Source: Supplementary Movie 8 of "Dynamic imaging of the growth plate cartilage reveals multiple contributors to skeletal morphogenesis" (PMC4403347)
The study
The authors culture metacarpals (forelimb long-bone cartilage) from chick and quail embryos in agarose grooves, film them on an inverted laser scanning microscope, track cells of the proliferative zone in 3D over time, and ask which cell behaviours contribute to cartilage growth.

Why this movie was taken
Most of the work uses GFP-labelled chick metacarpals; this one is from a transgenic quail embryo, for comparison between species. All nuclei carry H2B-mCherry (red). Green dots are not a fluorescent marker: they are computer-made spots marking nuclei segmented in IMARIS for tracking. Single panel, 3D view of a confocal stack (561 nm excitation, 1 µm optical sections, about 80 µm usable depth). There are 17 frames, about 1.07 h apart; the printed clock (read as h:min:s) runs from 0:00:00 to 17:08:21. Scale bar 30 µm. The quail's age and which end of the image is distal are not stated for this movie.

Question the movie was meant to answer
Do the nuclei change position as the cultured cartilage grows, and if so in which directions, how far, and does this depend on where they start?

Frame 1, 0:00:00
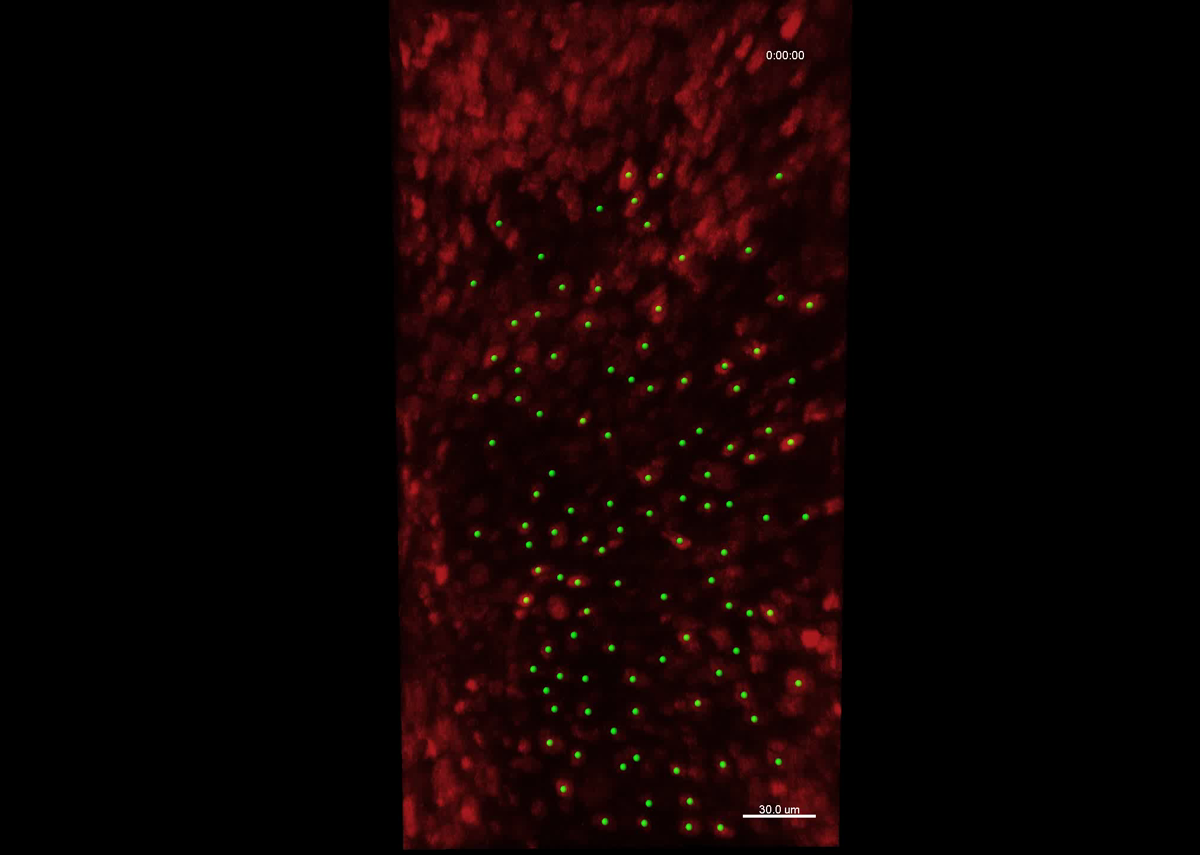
This is embryonic growth plate cartilage, in which chondrocytes sit embedded in a matrix they secrete themselves, mainly collagen II and aggrecan, whose fixed charge draws in water and makes the tissue swell. Growth plates in general lengthen through division, matrix deposition and cell enlargement. In chick cartilage, proliferative chondrocytes divide across the bone axis and some sister cells then pivot into columns (PMC5634781). A fibrous perichondrium wraps the cartilage and probably restrains its widening.

H2B-mCherry marks chromatin only, so cell outlines and matrix must be inferred. In the tracked core, nuclei are separated by unlabelled space, which would hold both cytoplasm and matrix. Nuclei are crowded at one end and along the flanks. A wider view of the same bone shows the crowded end continuing into the dense, broad end of the rudiment, so it is probably the resting-zone side, with the tracked core mainly proliferative zone; the elongated nuclei along the narrowing outer surface are probably perichondrium. Some core nuclei are round and others flattened across the long axis, without obvious long columns, although the projection superimposes different depths. Dim nuclei may simply lie deeper.

The roughly one hundred tracked nuclei now give the starting map. Uniform matrix expansion should spread neighbours apart in proportion to their distance, whereas intercalation should make them exchange places. Local division or swelling should make displacement depend on starting position. A single frame cannot distinguish these.

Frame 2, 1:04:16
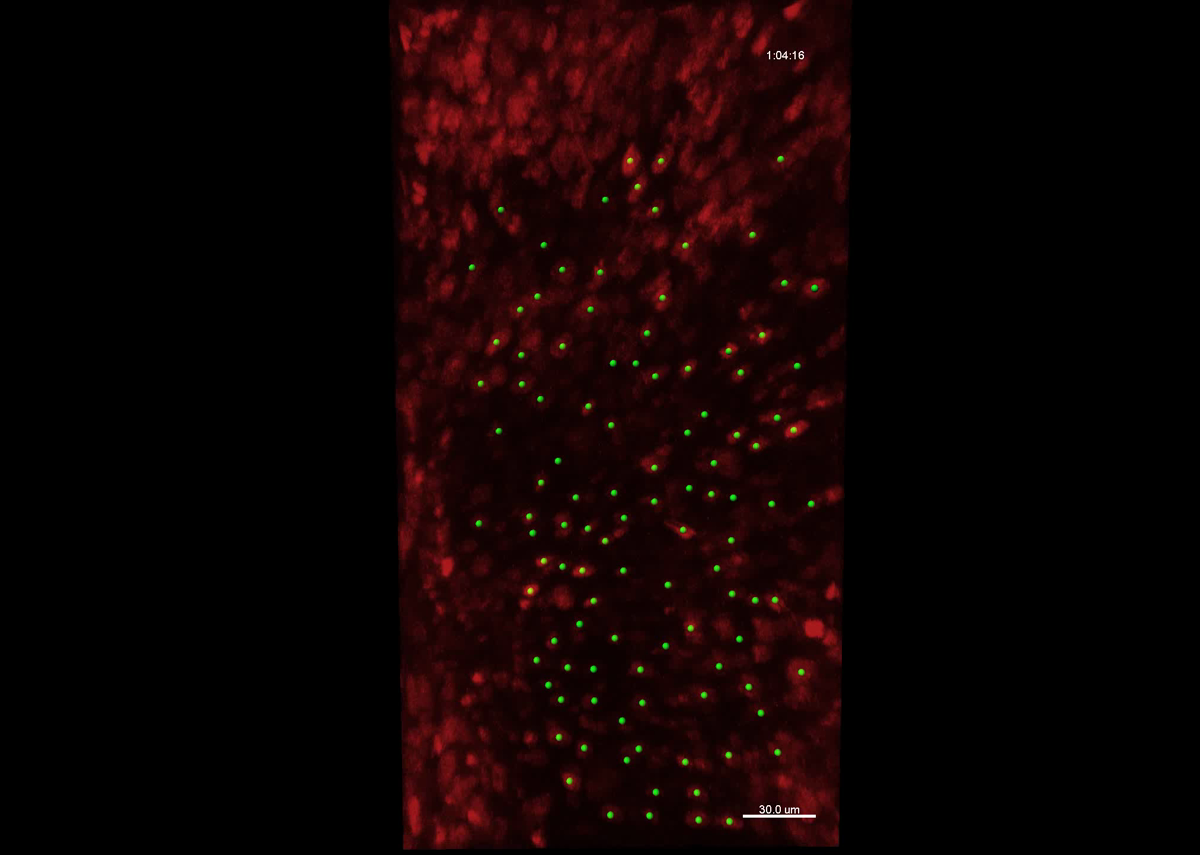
Over this first hour the tracked chondrocyte nuclei move together along the bone axis toward the crowded end, with little sideways movement. Nuclei near the crowded end travel roughly 6 µm and those at the opposite end only about 3 µm, so much of the motion is shared. Untracked flank nuclei also shift the same way, so part of it could be the whole rudiment sliding in its groove.

The part that differs with position is more informative: the far ends of the tracked core separate by about 3 µm, around 1% of its length. That is what axial expansion would give, probably from matrix deposition and swelling or cell enlargement, though slight tilting or uneven drift could mimic it over a single interval. Width barely changes, in keeping with (but not proving) perichondrial restraint.

Most neighbours keep their order, and no tracked nucleus clearly divides, so intercalation and division do not visibly explain this hour's movement.

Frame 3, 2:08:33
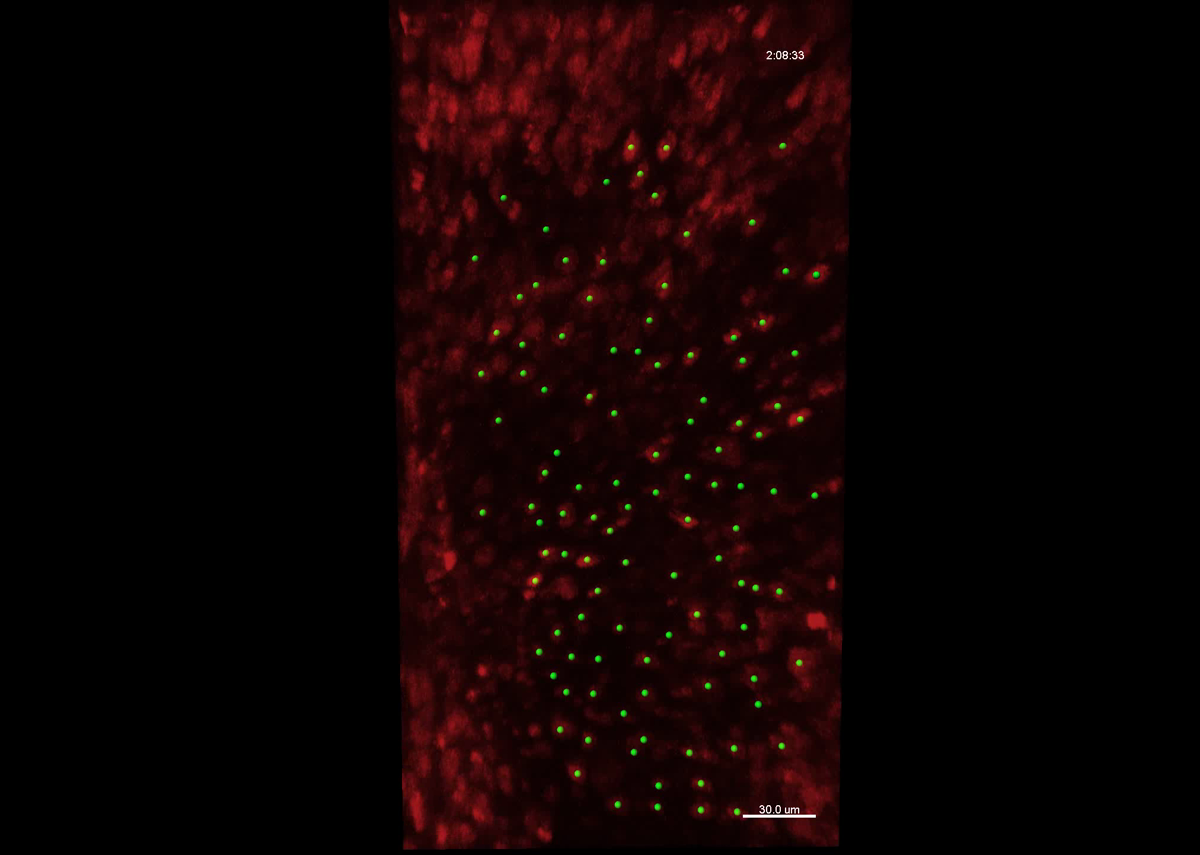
The chondrocytes continue their shared movement toward the crowded end for a second hour, and the gradient persists. Nuclei near that end advance about 5–6 µm, those at the far end about 3–4 µm, so the tracked core lengthens by roughly another 2 µm, just under 1%. Repetition makes a one-off tilt or jolt less likely, and it fits continuing axial expansion. Matrix swelling and cell enlargement remain candidates, but nuclei alone cannot separate them.

Untracked flank and crowded-end nuclei also shift forward, so sliding of the rudiment probably still accounts for part of the common motion. Most tracked nuclei also drift slightly to the same side, by 1–2 µm; because both sides do so, this looks like drift rather than widening.

Neighbours mostly keep their order. A few spacings change by several micrometres, including one side-by-side pair that draws closer in the lower core, which could be early rearrangement or tracking jitter. No tracked nucleus visibly divides.

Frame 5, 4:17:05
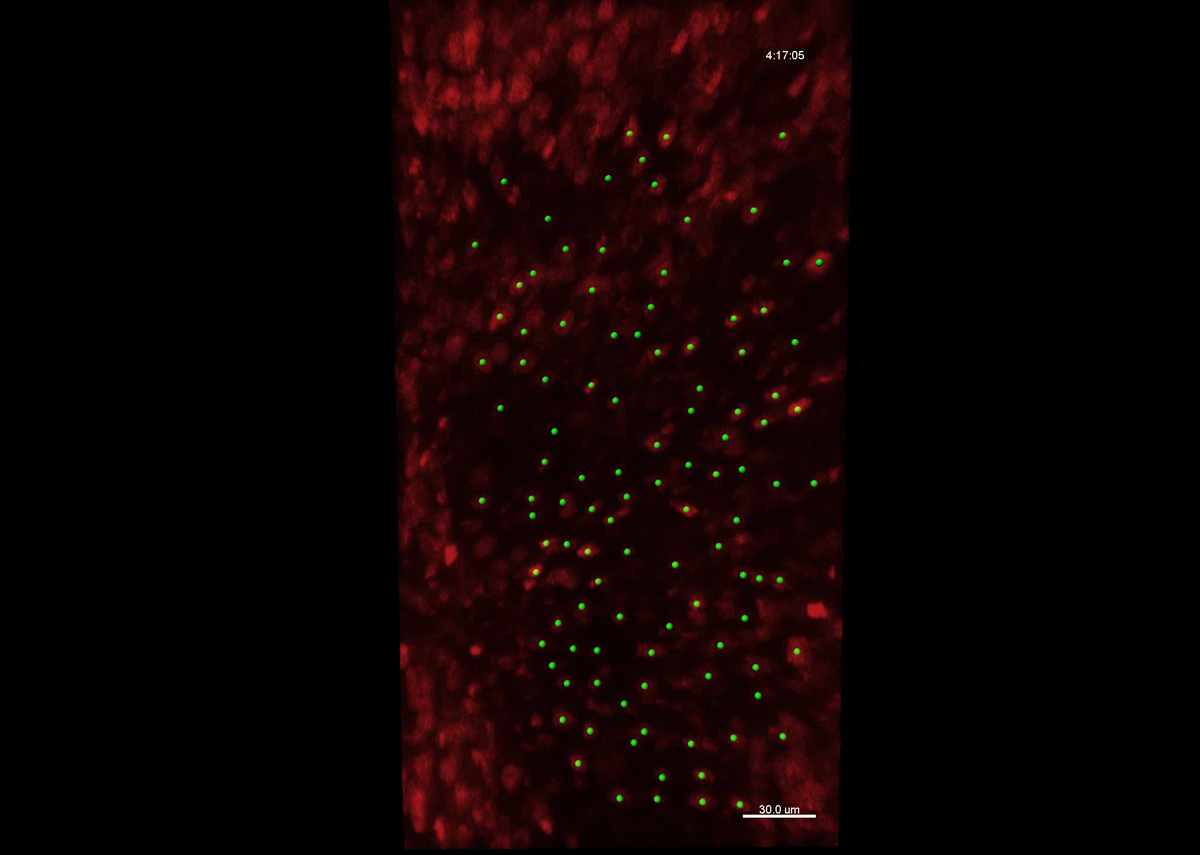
The chondrocytes keep moving together toward the crowded end, but more slowly. In two hours nuclei near that end advance about 5 µm, mostly in the first hour, and those at the far end about 3 µm; both regions had moved at roughly twice that rate before. Since flank nuclei share the movement, the slowing probably reflects, at least partly, the rudiment settling in its groove.

The tracked core still lengthens by roughly 2 µm, under 1%, nearly all in the first hour; in the second its ends move almost equally. Expansion is therefore weaker than before, and a slower growth rate or an earlier contribution from uneven drift are both possible. Width stays almost constant.

In the mid-core, one oblique pair of nuclei swings by about 3 µm until one lies almost behind the other along the bone axis. This could be local rearrangement toward a column, but one pair, possibly at different depths, proves little. No tracked nucleus visibly divides.

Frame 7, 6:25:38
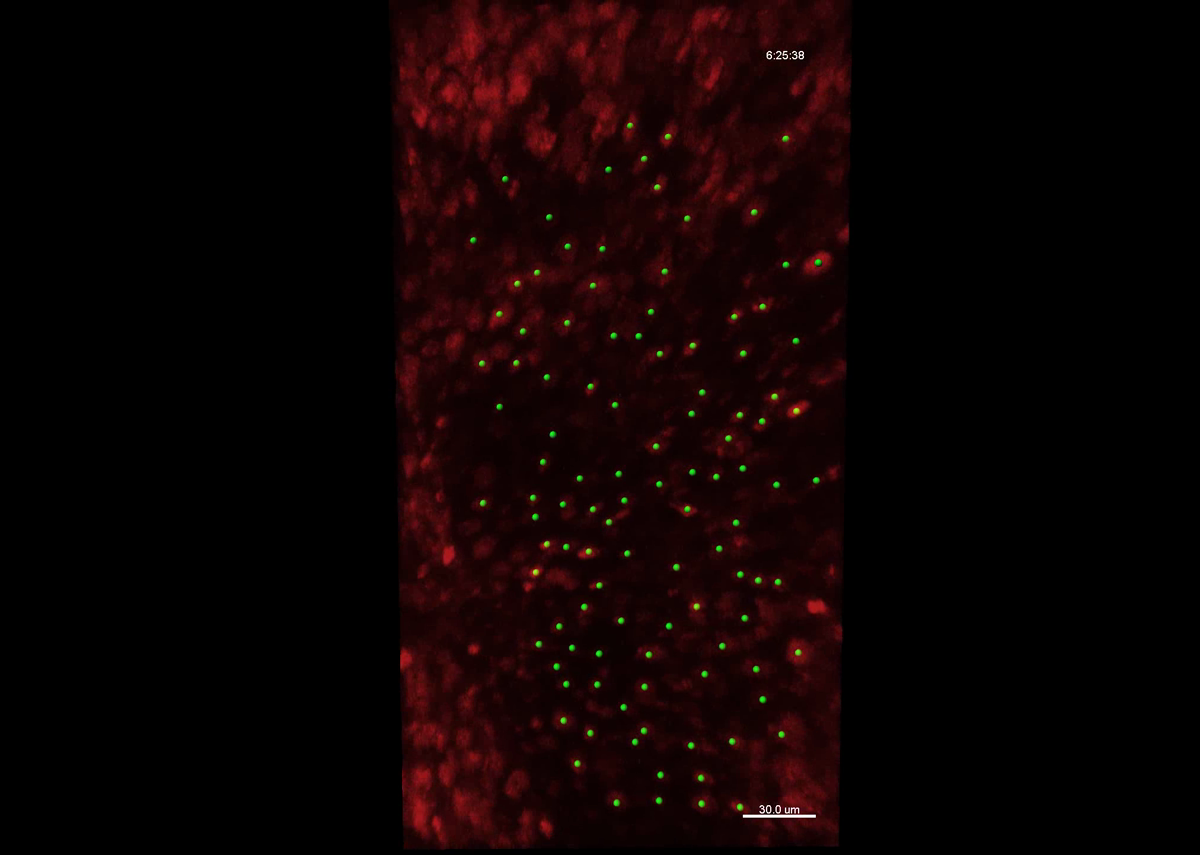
Chondrocytes divide within the cartilage while its axial expansion almost stops. In the first hour a tracked nucleus in the upper core, near one flank, splits into two daughters lying side by side about 7–8 µm apart, nearly across the bone axis; its spot jumps about 3.5 µm sideways because it stays with one daughter. In the second hour an untracked mid-core nucleus on the other side, in a crowded group, probably divides in a similar orientation. Such divisions add cells across the bone first, and would lengthen it only if the daughters later restack or grow apart.

The shared movement toward the crowded end has almost stopped. Most mid-core and far-end nuclei shift back by about 1 µm or less and flank nuclei mostly move less than 3 µm, so the earlier common motion looks more like the rudiment settling in its groove than growth. The core lengthens by only about 1 µm in two hours, under 1%, nearly all in the second hour.

Near the crowded end, two nuclei advance 3–4 µm while close neighbours stay put or move slightly back, which uniform swelling would not produce. In the lower core, two neighbouring nuclei spread sideways by about 3 µm in the first hour and stay apart, probably by local rearrangement or uneven expansion, though segmentation error could contribute. No long columns form.

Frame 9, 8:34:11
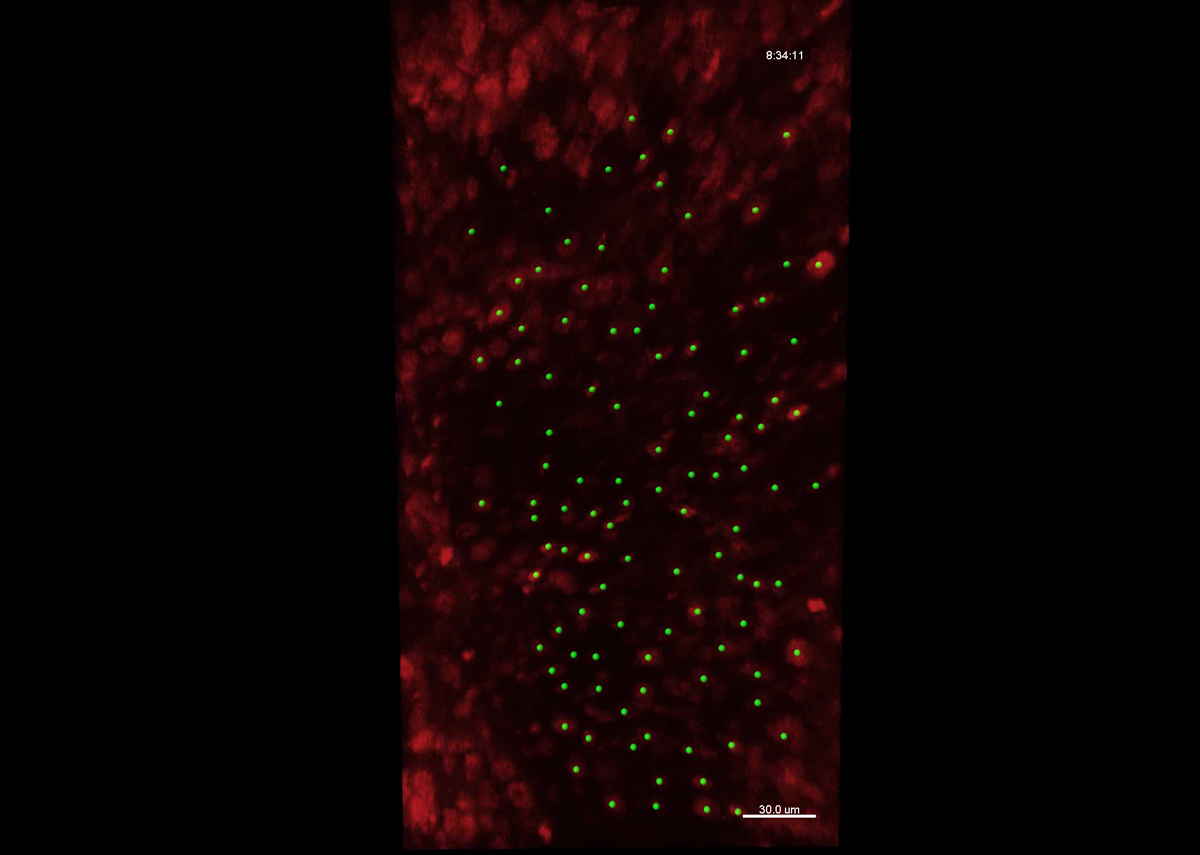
The cartilage core now stretches along the bone axis from both ends while some of its chondrocytes divide. Chondrocyte nuclei nearest the crowded end mostly advance about 1–3 µm, those around the upper-middle stay nearly in place, and those at the far end retreat about 2 µm. The tracked core lengthens by roughly 4 µm over two hours, about 1.5%, while its width hardly changes.

Sliding of the rudiment cannot separate the ends this way, so this is the clearest sign yet of axial expansion, which has sped up since the previous interval. Several bright flank nuclei beside the lower core barely move, which argues against simple rescaling, though tilt remains possible. Matrix deposition and swelling or cell enlargement, restrained sideways, probably drive it.

In the first hour a tracked nucleus in the upper core gives way to two daughters about 8 µm apart, lying almost exactly across the bone axis; its spot shifts nearly 4 µm sideways as it follows one of them. By 8:34 a dimmer, untracked upper-core nucleus has also become a transverse pair. These divisions place daughters side by side, so they cannot by themselves account for the axial stretch here. Most other neighbours keep their order.

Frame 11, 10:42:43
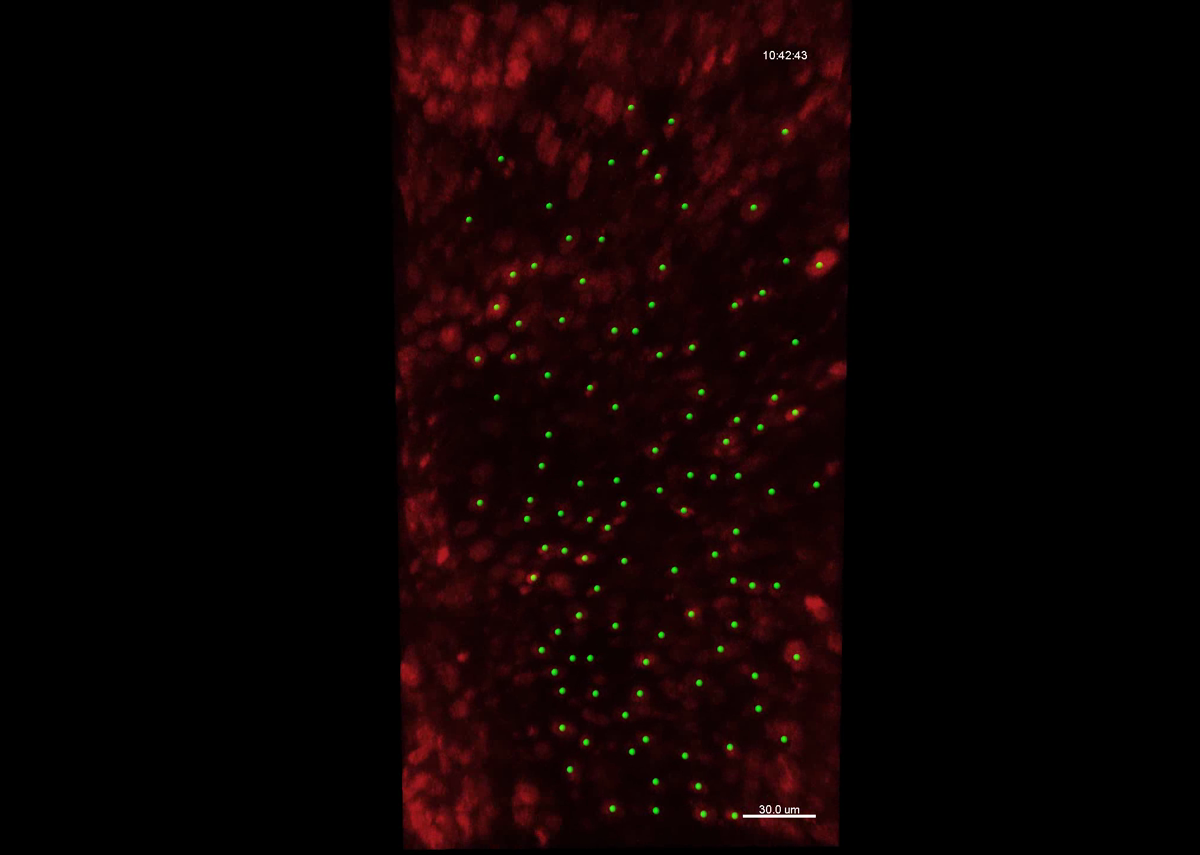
The cartilage core keeps stretching along the bone axis for a second interval, across both hours, making a single tilt less likely as the cause. Chondrocyte nuclei toward the crowded end advance by roughly 1–5 µm, those in the upper-middle stay put, and those at the far end retreat about 1–2 µm. The core lengthens by about 5 µm, under 2%, while its width changes little.

Stretching now depends on position: the third nearest the crowded end extends about three times more, for its length, than the rest. Matrix deposition and swelling or cell enlargement are probably stronger there, or resistance is weaker. Beside this region, untracked flank nuclei advance about 4 µm on one side but only about 0–1 µm on the other, so the two edges do not move alike; uneven expansion or slight rotation could produce this.

One mid-core spot shifts about 4 µm obliquely, mainly in the first hour, and ends level with two side-by-side neighbours, but the nucleus beneath it is hard to resolve, so mistracking is possible. Daughters of the recent divisions stay side by side, most neighbours keep their order, and no new division is visible.

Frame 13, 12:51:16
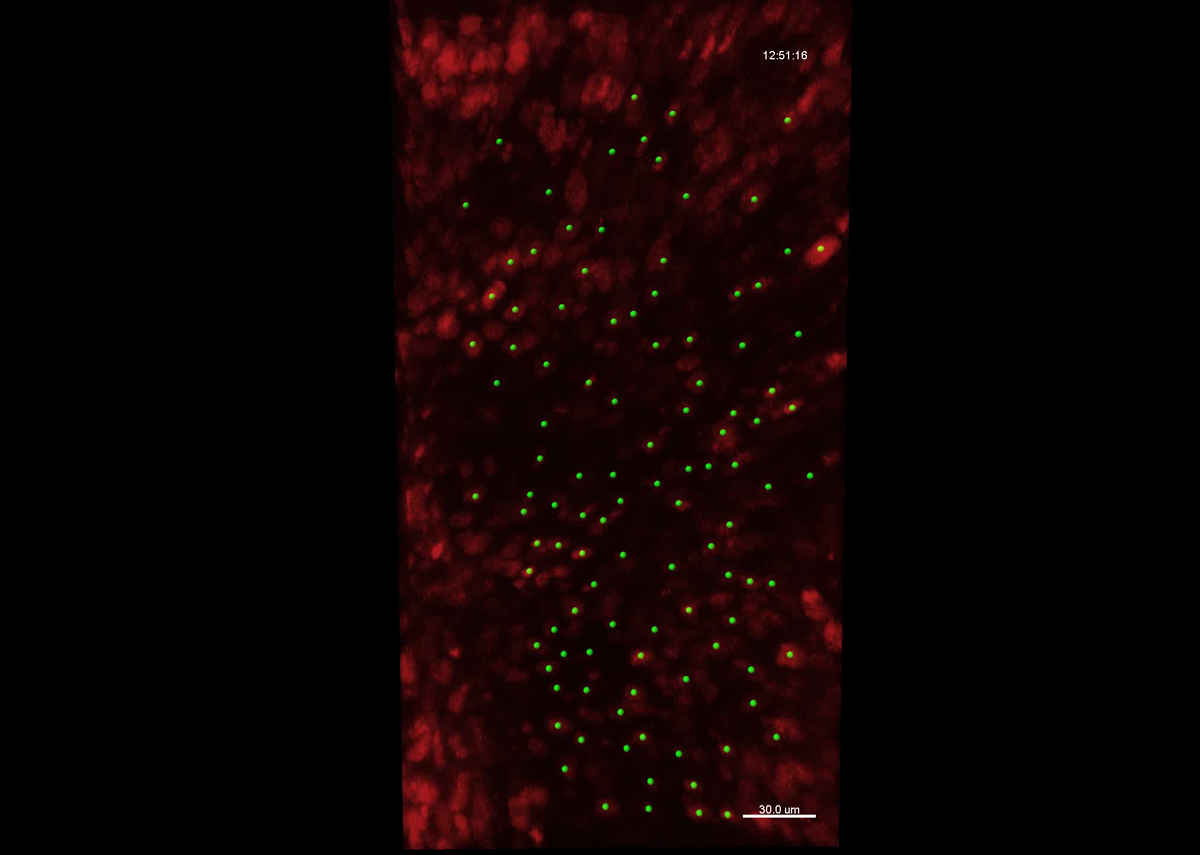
Chondrocytes divide in several places as the cartilage core keeps stretching along the bone axis. In the first hour the bright tracked nucleus in the upper core near one flank splits into two touching daughters, set obliquely to the axis. In the lower-middle core an untracked nucleus becomes brighter and more compact by 11:46, as condensing mitotic chromatin would, and is two daughters about 10 µm apart by 12:51; a dimmer mid-core nucleus divides in the same hour. Both of these pairs lie nearly across the axis.

The stretch is superimposed on renewed shared movement toward the crowded end. Nuclei near that end advance about 4–7 µm, mid-core nuclei 2–4 µm and far-end nuclei only about 1 µm. The core lengthens by roughly 4–5 µm, just under 2%, similarly in both hours. Advance falls off fairly smoothly along the core, as distributed matrix swelling or cell enlargement would produce, so the crowded third's stronger stretch last interval was probably transient. Lower-core nuclei on both sides drift about 2–3 µm the same way, suggesting slight rotation rather than widening.

One lower-core nucleus shifts about 5 µm sideways, exceeding its neighbours, and one side-by-side upper-core pair becomes offset by about 3 µm along the axis, still far from stacking. Most neighbours keep their order.

